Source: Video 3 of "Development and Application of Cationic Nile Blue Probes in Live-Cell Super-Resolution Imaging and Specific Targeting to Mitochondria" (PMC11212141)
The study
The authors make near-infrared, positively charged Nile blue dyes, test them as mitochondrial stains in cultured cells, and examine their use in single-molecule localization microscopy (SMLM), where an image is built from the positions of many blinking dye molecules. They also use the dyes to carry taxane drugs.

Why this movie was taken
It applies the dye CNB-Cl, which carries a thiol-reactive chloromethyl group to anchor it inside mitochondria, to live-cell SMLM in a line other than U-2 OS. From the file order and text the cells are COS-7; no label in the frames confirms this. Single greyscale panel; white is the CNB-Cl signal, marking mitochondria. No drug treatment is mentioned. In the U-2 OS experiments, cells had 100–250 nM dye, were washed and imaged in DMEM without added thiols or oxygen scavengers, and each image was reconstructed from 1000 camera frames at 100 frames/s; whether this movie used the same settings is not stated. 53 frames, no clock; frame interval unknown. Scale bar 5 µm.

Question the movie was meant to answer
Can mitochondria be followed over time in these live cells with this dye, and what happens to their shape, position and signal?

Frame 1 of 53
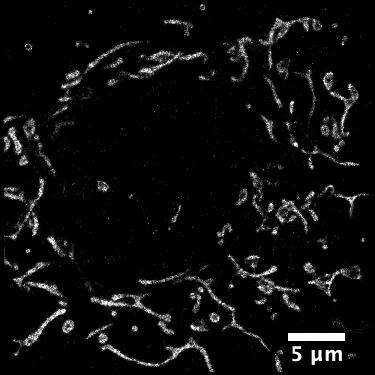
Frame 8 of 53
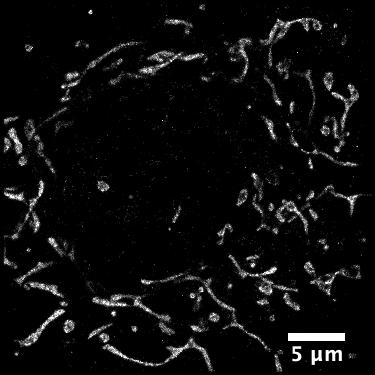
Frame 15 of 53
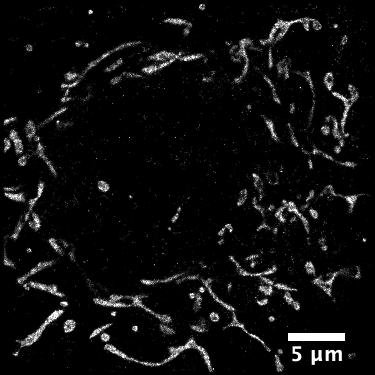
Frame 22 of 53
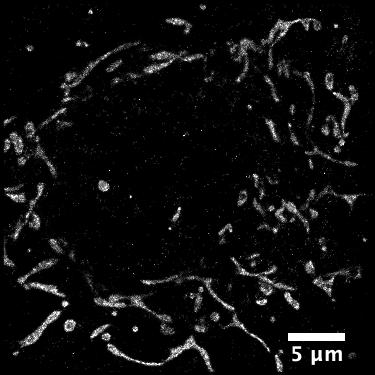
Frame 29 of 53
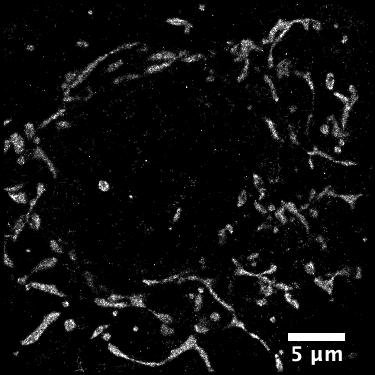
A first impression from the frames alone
The rod reverses its thick-thin polarity as it shortens. Seen: at frame 1 the outer, forked end is broad and the end nearest the nucleus is a thin neck. By about frames 29-35 the width is nearly even. From frame 42 to 53 the nuclear end is the fat one and the outer end tapers to a point. The notes report shortening and filling but not that the end holding the bulk has switched. Simple photobleaching or uniform swelling should keep the original asymmetry. Inference: matrix and membrane may flow along the organelle towards one end, driven by a tension difference between ends, with the outer end held or pulled and the inner end released. A slow tilt in depth is an alternative.

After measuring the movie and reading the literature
A shortening mitochondrion swaps its thick end
In one living cell, a single rod-shaped mitochondrion shortened by about a third while its thicker outer end thinned to a point and its thinner end, nearer the nucleus, became the fat one; the movie does not show what caused this.

One rod in one cell does what the reader described. It starts as a lopsided dumbbell with a broad outer bulge, two thin outer prongs, a mid-rod waist and a slimmer nuclear end. The widths become equal near frames 29-31, and by frames 42-53 the nuclear end is fat and the outer end pointed. Among five isolated rods I could follow, this is the one clean reversal; a second partly straightens a bent tail, two only even out and one does not reverse.

What cannot be tested comes first. Nothing marks the contents, no depth was recorded, tension was not measured and there is no unlit control. Flow and its cause are therefore inferences.

The shape change itself exceeds noise. Frames overlap by about eight, so about seven are independent. Nuclear minus outer width goes from about -0.11 to +0.35 µm, at every relative threshold, and dimming an early frame does not produce it. A round neighbour dims similarly and shrinks by only about 10%. The fixed-cell movie was a poor control: its two large objects mostly kept their asymmetry, but small ones flipped through segmentation error. Tilt would need micrometres of depth and would not widen one end.

Both tips retreat, yet the centroid moves towards the nuclear end. The outer half loses about 40% of its estimated volume and the nuclear half more than doubles. The gain exceeds the loss, so local swelling or a changed cross-section contributes and might suffice with separate outer retraction. I give real transfer about even odds.

The reader's force model is weaker than the observation. The outer prongs reach background by frame 25, before most outer thinning, while the dot beyond them stays bright. The outer end therefore tapers after its visible attachments are gone, which is not what a held outer end predicts, unless a dim tether remains. The nuclear tip was already retreating, so prong loss did not start the shortening.

The setting is ordinary. Mitochondria in this cell become shorter, rounder and more numerous, and a neighbour empties its arms into its body. The HeLa tube thins at its tip and bulges beside it, without a clean reversal. Light or dye stress is plausible and untested. The paper uses the movie only to show that the dye works in COS-7 cells; Figures 2I, S14, S15 and S16 do not analyse it. Tension-shaped COS-7 mitochondria and tubule retrieval are published. What remains is one rod whose bulk changes ends, a modest variant of known behaviour.

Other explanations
1) Local swelling of the nuclear end plus separate outer retraction, without transfer: about 35%. For: total volume up about 30-50% at relative thresholds. Against: area nearly constant, outer half down about 40%, centroid shift. Not separable without photoconversion.
2) Slow tilt: 5%. The shortening would need about 46 degrees and 3.4 µm of depth (calculated); both ends stay visible; outer/nuclear density ratio only 0.94 to 0.89. It would not widen the nuclear end.
3) Bleaching or density loss: under 5%. Relative thresholds and the dimming null keep the original asymmetry; a round neighbour dims 111 to 72 with diameter 1.08 to 0.97 µm, a 10% loss that is in the same direction as part of the outer thinning.
4) Defocus or sideways bending within one window: about 5%. For: the nuclear half bulges to one side from frame 34. Against: the outer taper is narrow, not blurred.
5) Fusion or overlap: under 5%; no joining object is seen.

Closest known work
Nearest: PMC10998583 (opened). Same: COS-7 body-and-tail mitochondria, tubules pulled out, retrieved or broken, body rounding under tension. Differs: no thick-end swap in the passages read; force was applied there. Left as new: one rod whose bulk changes ends.
PMC11853634 (opened). Same: laser excitation of mitochondrial dye reshapes mitochondria during imaging. Differs: pearl-necklace in fibroblasts.
PMC7382495 (opened): live STED of mitochondrial widths and links; no reversal in the passages read.
PMC10215794 (opened): review of extending and retracting tubules; background.
PMC13627768 (opened): pearling review; keyword search returned one methods passage only.

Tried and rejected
Against or failed: first dimming null had SD 0.096 and segmentation failures, and its round-body control missed the object; replaced in a check. Threshold 18 merged the rod with a neighbour at frame 17. Tracking of other rods lost or merged most, so 5 is a small, hand-selected denominator. Fixed-cell control: 5 objects; the large (105,98) kept its sign in 5 of 5 windows, the large (48,81) in 4 of 5, and three small ones flipped with segmentation, so this control cannot give a false-positive rate and shows that automatic widths of small objects can flip falsely; this further weakens the (24,180) case. First prong boxes were misplaced and corrected in a check. A check kymograph stripes are a diagonal-binning artefact. One literature search returned nothing relevant.

